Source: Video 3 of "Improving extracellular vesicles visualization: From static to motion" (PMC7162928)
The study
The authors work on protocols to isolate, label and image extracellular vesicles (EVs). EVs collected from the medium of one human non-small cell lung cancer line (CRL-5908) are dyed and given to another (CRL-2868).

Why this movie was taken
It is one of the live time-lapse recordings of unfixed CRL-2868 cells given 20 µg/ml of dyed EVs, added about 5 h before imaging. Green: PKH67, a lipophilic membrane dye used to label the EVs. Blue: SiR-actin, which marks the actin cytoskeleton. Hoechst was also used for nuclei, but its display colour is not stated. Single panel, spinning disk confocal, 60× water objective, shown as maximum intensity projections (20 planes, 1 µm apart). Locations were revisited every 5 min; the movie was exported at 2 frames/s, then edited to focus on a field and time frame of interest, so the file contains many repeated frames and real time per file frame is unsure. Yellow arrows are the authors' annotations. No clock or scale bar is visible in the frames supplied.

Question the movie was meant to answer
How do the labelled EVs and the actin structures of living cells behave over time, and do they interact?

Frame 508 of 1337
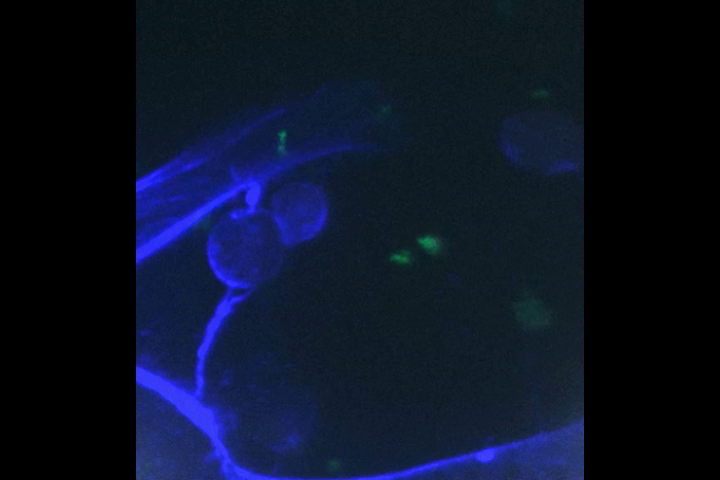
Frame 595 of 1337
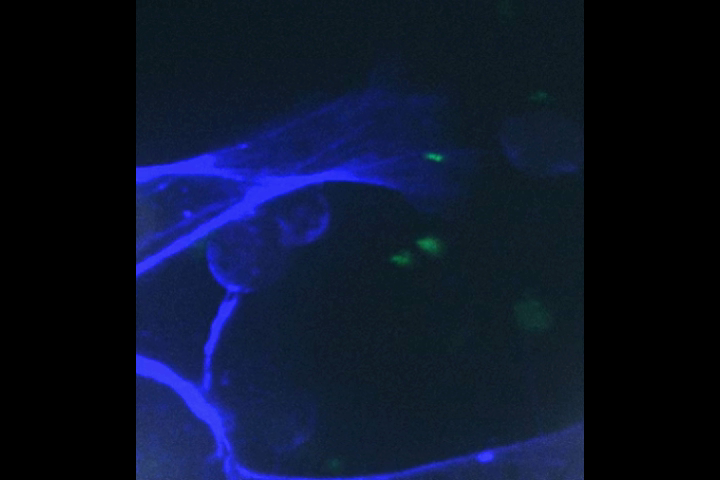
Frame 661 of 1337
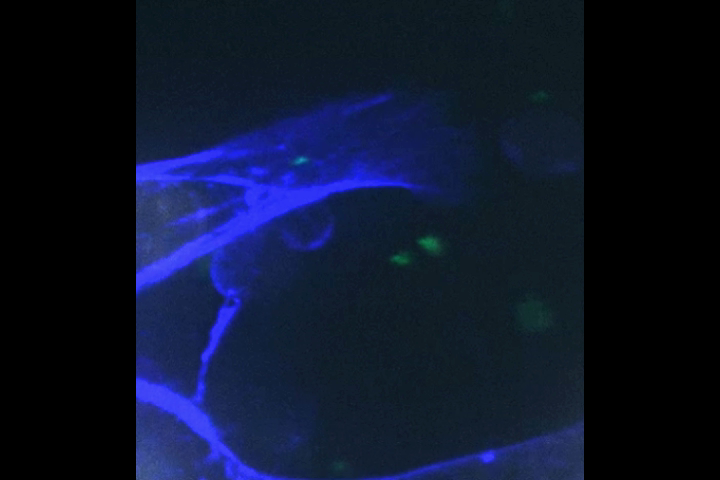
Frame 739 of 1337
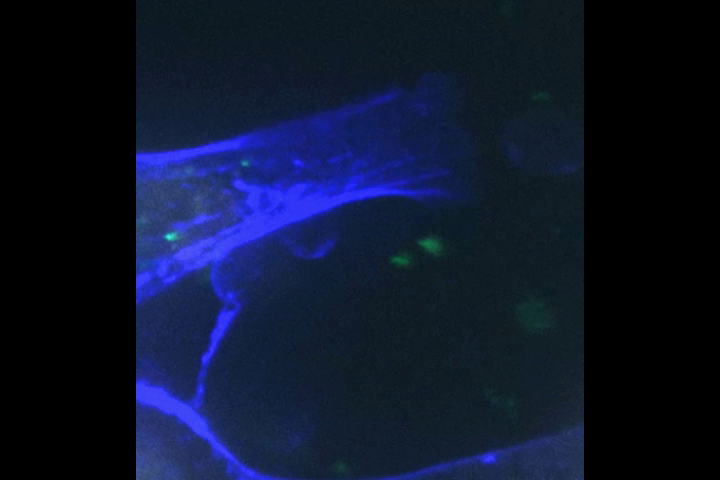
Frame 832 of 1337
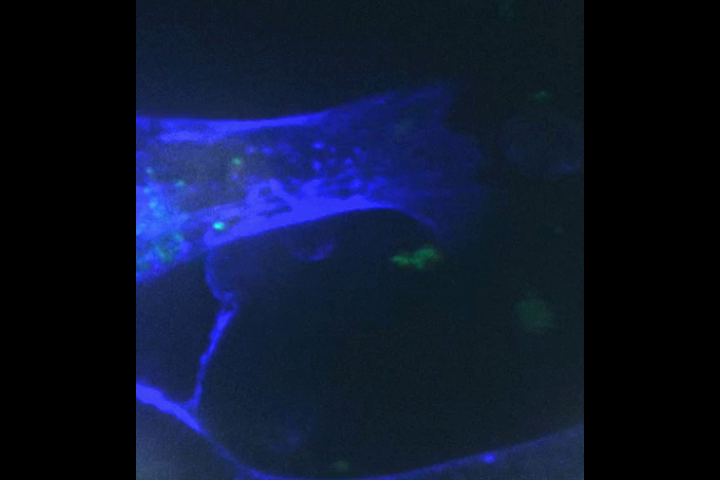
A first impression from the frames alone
An actin node born at the contact with the tethered bodies may become the large mobile actin blob. Seen: the neighbour's lower bundle meets the bright spur between the tethered bodies (495-533). The spur merges with the cable, and a looped, triangular actin network stands at that place (647-832). It breaks into bars (876-914), and a large irregular actin-positive mass then occupies the same part of the cell and travels rearward with the body (1024-1282). The notes treat the spur and the blob as separate. Inference: they may be one lineage, in which the neighbour pulls off or engulfs actin-rich material from the older tethered body, as in trogocytosis, or builds a lasting actin node at that adhesion. Known alternative: SiR-actin derives from jasplakinolide, which can stabilise F-actin and cause actin masses.

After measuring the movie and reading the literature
Contact actin node does not become the blob
In the one event filmed, a bright actin knot stays where a spreading cancer cell ran over a tethered round body, while the actin lump that later slides back inside that cell can be followed to a separate spot 5 to 8 micrometres further along.

The claim needs three tests: z position, donor and recipient labels, and cells without SiR-actin. None can be run on this file. What can be tested is whether node and blob are one object, in one event in one cell, and that came out against the claim.

The described shapes are real. A bright spur sits between two tethered bodies long before the neighbour arrives. The neighbour's cable meets it at f490-532; a knob and loop stand there from f640, bars follow at f874-940, and an irregular mass is clear by f1003.

Position separates them. The node stays at x=250-260 in 19 of 19 images from f640 to f1024, with a spread of 2 px against 12-15 px in control windows, and the spur was at x=252-255 before. Debris shows little stage drift. In a maximum projection this may be the body's own spur seen through a thin lamella, or an anchor made by the neighbour.

The blob is elsewhere. It and the node coexist in 13 of 13 images from f766 to f1024, 5-8.5 um apart. Of 54 jittered tracks started on the node at f790, none reaches the blob by f1003; of 54 started on the distal thickening, 53 do. These tracks are repeats on one event, not independent cases.

Three results limit this. Tracked back to f640, most blob tracks lie about 3 um from the node inside a saturated cable, and 6 of 54 node tracks from f640 reach the blob. The loop's right limb runs into the blob's rear horn. At the lowest threshold the two separate only from f961. A minor contribution or a common early cable origin thus remains possible.

Engulfment or nibbling has no support: the node does not move off with the neighbour, body outlines remain at the end, and the bodies' dimming matches an untouched one. Without labels it is not excluded.

The cause of the masses is untested. Both other movies show irregular actin masses without a tethered body there; neither repeats the sequence. The Video 1 contact control is weak because glare hides the contact. Cells had 100 nM SiR-actin, the low end of the range reported to aggregate F-actin in HeLa (PMC12684325). Fixed cells in Figs 3 and 4 lack comparable large masses, which fits but does not prove a live-dye effect.

The paper discusses EV capture only; Fig. 5 shows the contact without comment. What is left is a single fixed node of unknown origin, of low interest.

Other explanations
A. Single lineage, spur to node to blob, as written (about 6%). For: 6 of 54 node starts at f640 reach the blob; early convergence. Against: 54 of 54 from f790 stay; 13 of 13 images show both.
B. Minor contribution of loop actin, through the right limb or the early shared cable (about 40%, compatible with the best explanation). For: limb track, convergence. Against: clipped display prevents mass accounting.
C. Trogocytosis or engulfment (about 4%). Against: the node does not move with the neighbour; body outlines remain at the site at f1216-1324. Dimming of the bodies is not loss: an untouched body fades from 134 to 42 grey levels. No donor label, so not excluded.
D. SiR-actin as the main cause of the masses (about 45%, compatible with the best explanation). For: dose; masses in Videos 1 and 2; cells stained after fixation in Figs 3 and 4 show no comparable large masses, though with some puncta and bright foci. Against: fixed and live cells differ in more than the dye timing; ordinary cable collapse would also do.
E. Drift, splice or compression artefact (about 2%): reference stable until f1282.

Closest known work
Nearest: PMC12684325 (opened by keyword): SiR-actin at 0.1-10 uM for 6 h in HeLa condenses F-actin into bright aggregates, not seen with SiR-XActin. Same: probe, low end of dose. Different: cell line, no contact event followed. Left as new: only an unexplained single case of an actin node fixed at a contact site.
PMC6695441 (opened by keyword): non-professional phagocytosis; whole-cell engulfment scored by dye, no actin node followed.
PMC7956485 (opened by keyword): trogocytosis review, including Rac-induced actin at lobe necks in C. elegans; transfer is shown there and not here.
PMC13522565 (not opened, abstract): adhesion complexes assemble where zebrafish epithelium touches apoptotic cells; a possible parallel for an anchored node.

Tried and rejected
Forward NCC of the spur with one large patch slid down the moving cable edge (y=248 at f874); it follows the edge, so I relied on the fixed-band peak with control windows and the jittered tracks. Node and loop-apex tracks after f1024 jump, so the node's fate is unknown. The cable-edge finder fails at x<235. Component areas merge blob and cable before about f1090, so blob volume was not used. Video 1 DNA-body segmentation fails from f135. Body dimming rejected as evidence of engulfment.

